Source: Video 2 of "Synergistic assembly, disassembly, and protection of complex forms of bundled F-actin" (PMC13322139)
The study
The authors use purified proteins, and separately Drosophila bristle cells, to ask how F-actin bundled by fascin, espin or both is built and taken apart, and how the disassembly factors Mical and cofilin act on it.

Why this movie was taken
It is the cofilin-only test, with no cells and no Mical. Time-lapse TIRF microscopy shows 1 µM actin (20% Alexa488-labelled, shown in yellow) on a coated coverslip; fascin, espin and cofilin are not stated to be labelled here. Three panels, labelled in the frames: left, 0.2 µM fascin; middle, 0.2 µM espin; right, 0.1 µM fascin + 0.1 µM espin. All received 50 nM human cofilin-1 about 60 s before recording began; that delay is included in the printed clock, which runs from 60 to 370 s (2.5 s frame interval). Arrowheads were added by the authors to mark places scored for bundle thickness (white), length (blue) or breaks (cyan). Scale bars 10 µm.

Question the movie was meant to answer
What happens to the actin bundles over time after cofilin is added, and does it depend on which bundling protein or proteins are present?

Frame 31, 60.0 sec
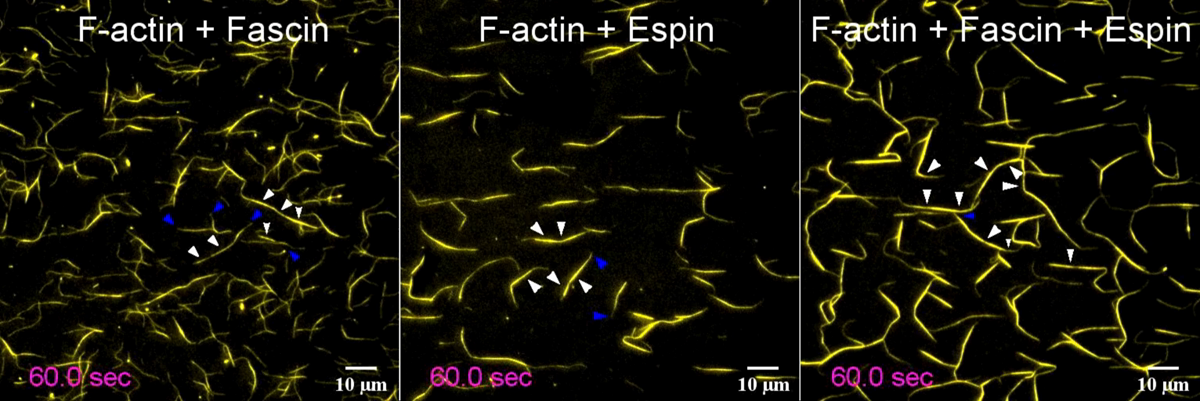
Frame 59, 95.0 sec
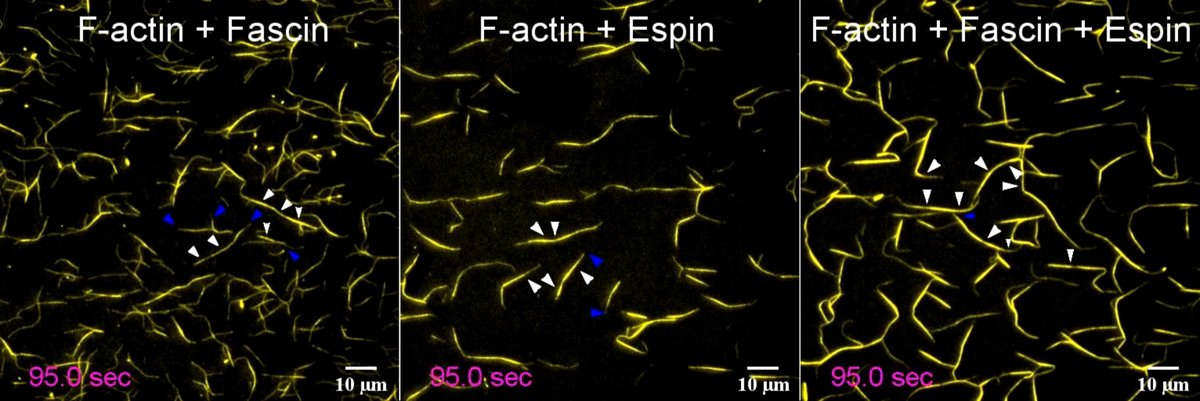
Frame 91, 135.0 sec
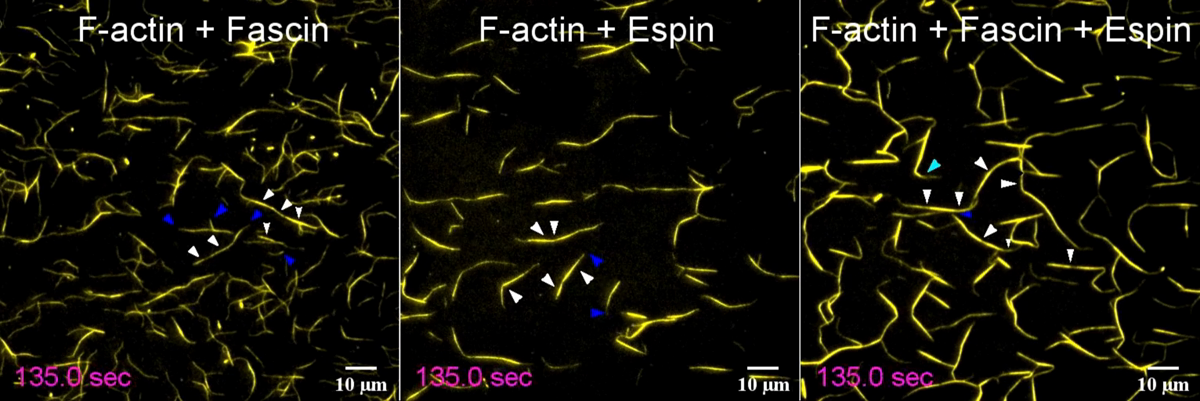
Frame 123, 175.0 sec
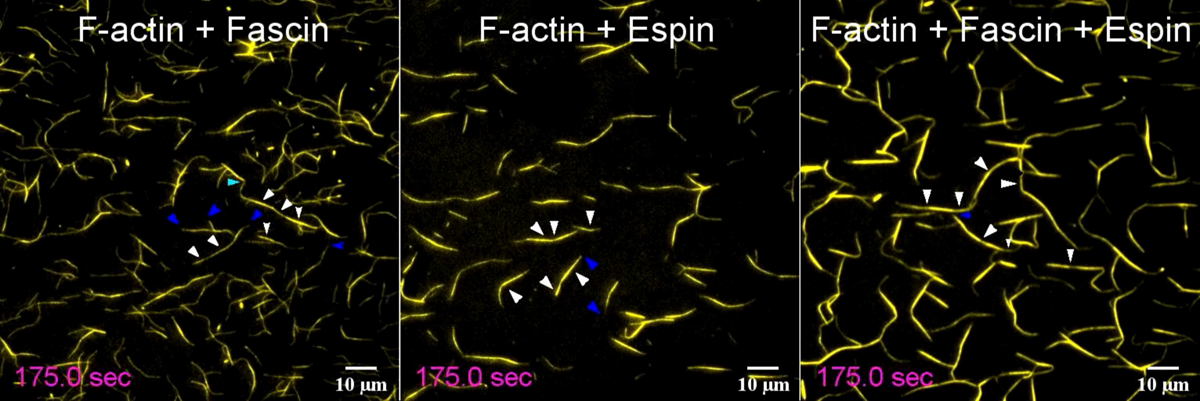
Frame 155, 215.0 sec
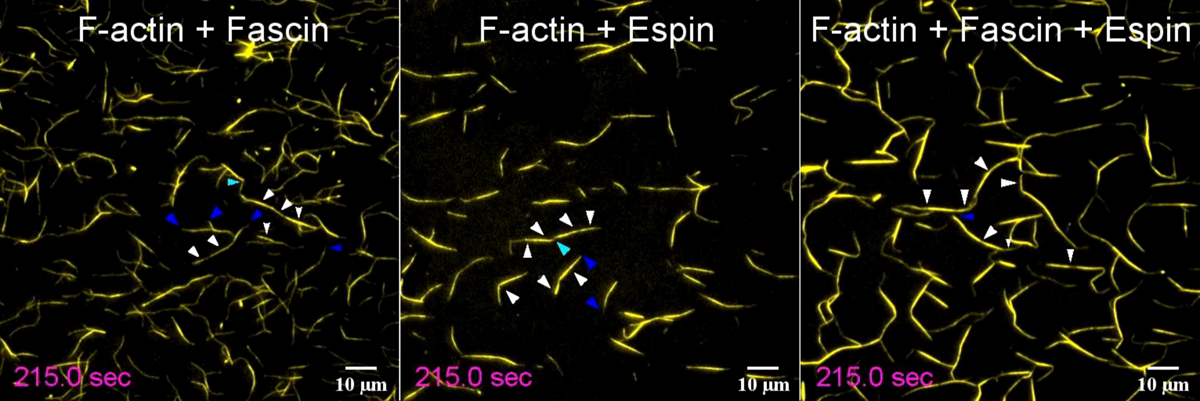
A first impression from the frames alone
Two espin bundles shorten gradually from one tapered end, then slow once a blunter core is left. Seen in frames: by eye in the close-ups, the diagonal bundle loses roughly a quarter of its end-to-end length from its upper tip, while its lower end stays nearly fixed. The small curved bundle loses a similar or slightly larger share from its faint lower tail, mostly before about 240 s, then changes little and looks straight and blunt. No gap and no freed piece is visible in the sampled frames. The notes stress breaks, and say the ends at the central break do not recede. Inference: cofilin may trim tapers that contain few filaments, subunit by subunit or in pieces below resolution, and stall where many crosslinked filaments end together. The one-sidedness could reflect filament polarity, since espin bundles are usually unipolar, or simply which end is tapered.

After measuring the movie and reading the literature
Espin–actin bundles shorten at ends after cofilin
With cofilin present, the two marked espin–actin bundles get shorter, one of them clearly from both ends, but the authors already mark these same tips and score this as bundle shortening.

Two limits come first. No movie here lacks a disassembly factor, so the role of cofilin cannot be tested in these pixels; it rests on the authors' statement that bundle length stays constant without the proteins. Filament polarity was not marked, so it cannot be tested directly either.

Both marked espin bundles do shorten, 2 of 2. The diagonal bundle is solid: it loses 23-24% of its visible length at three thresholds, and 17-24% after allowing for its core's dimming. The small curved bundle loses mainly a very faint tail: 26% at the lowest threshold after correction, but 15, 11 and 4% at higher ones.

The reported pattern is not upheld. The diagonal bundle loses about 3.0 µm at the named upper tip and 1.4 µm at the end said to be fixed. The named tip slows but continues; the other end is the one that stops. The small bundle's tail dims abruptly between 232.5 and 235 s, yet a controlled comparison could not tell a step from a kinked smooth loss. Whether it truly stalls afterwards is unresolved, because its late shortening was not corrected for dimming.

The plainest account is ordinary shortening and thinning at bundle ends. In this field 13 of 15 reliably traced espin bundles lost at least 0.7 µm from an end; in Video 1 it was 19 of 26 and in Video 3, 15 of 15. One-sided loss was found in 8 of 19 bundles, against 8.4 expected if ends are paired at random, so polarity is not needed, though it is not excluded.

I first took fainter tips to retreat further. With doubtful traces removed this falls to p 0.051 and 11 of 14 bundles (p 0.057), and none of the other eight panels shows it. The reader's mechanism, trimming of few-filament tapers with a stall at a crosslinked core, is therefore possible but untested: filament number, subunit loss and small departing pieces were not measured.

The source paper already has the finding. Fig. 5 B shows these two bundles with blue shortening arrowheads on these tips and plots the rate; Fig. S4 E repeats it. Figs. 4 C and 6 B show the same event class in the companion movies, sometimes at both ends. The review history gives end peeling and depolymerisation. The nearest other paper opened, on fascin bundles, reports slower cofilin attack on larger bundles. What remains is a small end-by-end count, of little interest without polarity marking and a no-cofilin control.

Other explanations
Filament polarity sets one faster end. For: A's upper tip loses about twice its lower tip. Against: both A ends lose; 8 of 19 espin bundles were one-sided at a 0.7 µm cut, 8.4 expected from shuffled ends (p 0.78). This small test cannot exclude a polarity effect, and polarity was not marked. About 15%.

Abrupt severing of tail stubs. For: B's drop at 232.5-235 s; 15 of 23 espin ends losing 1 µm or more had half of it within a 7.5 s window, a measure inflated by noise and swinging. Against: BIC tie for B and A's upper tip, ramp for A's lower tip. About 50% for B's tail.

Bleaching, focus or tilt. For: B's loss falls to 4-15% at thresholds of 20 and above once core dimming is corrected, and dimming alone to 74% gives 5-20% for B; brief intensity dips at 95 and 257.5 s. Against: A keeps 17-24% after correction; B's tail box loses 98%. Under 5% for A; about 30% as a main contributor to B's change other than its faint tail.

Stall at a blunt crosslinked core. For: B's core hardly shortens after correction (4% at threshold 60) and A's lower tip stops. Against: A's upper tip continues. About 20%.

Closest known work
PMC13322139 (opened; the source): same bundles, same tips, already scored as shortening, with end peeling and depolymerisation stated in its review history. Left over: the count that one-sided loss is no commoner than chance (8 of 19), in one field.

PMC10949937 (opened, keyword passages): fascin two-filament bundles fragment about ninefold slower than single filaments under cofilin, and cofilin clusters start more slowly on larger bundles. Compatible with thin regions going first. Differs: fascin, fragmentation rather than tip retreat, no espin.

PMC6417862 (abstract only): ADF/cofilin networks shed large fragments at the trailing edge, wider networks are longer. Not espin bundles.

PMC6876572 (abstract only): cofilin with CAP depolymerises pointed ends. Single filaments.

Rajan et al. 2023, cited for peeling, was not found in the search and not read.

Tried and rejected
Tip brightness predicting retreat: nominal p 0.023 on all traces, lost on reliable traces (p 0.051) and in 8 of 8 other panels. Withdrawn as support.

One-endedness as a rule: shuffled-ends test null in 4 of 4 panels tested (main espin p 0.78, main fascin 0.87, Video 3 espin 0.47, Video 1 espin 0.18).

Stepwise loss: first BIC run favoured steps, but it lacked broken-line models; with them 2 of 3 tips tie and 1 is a ramp.

First synthetic control used an inflated noise level (18.8); redone with 1.64.

Cumulative registration under-corrected drift (9.8 against 12.0 px). Half-of-core thresholds gave a false jump across A's dim joint.

Length loss uncorrected for dimming overstated B's core shortening.

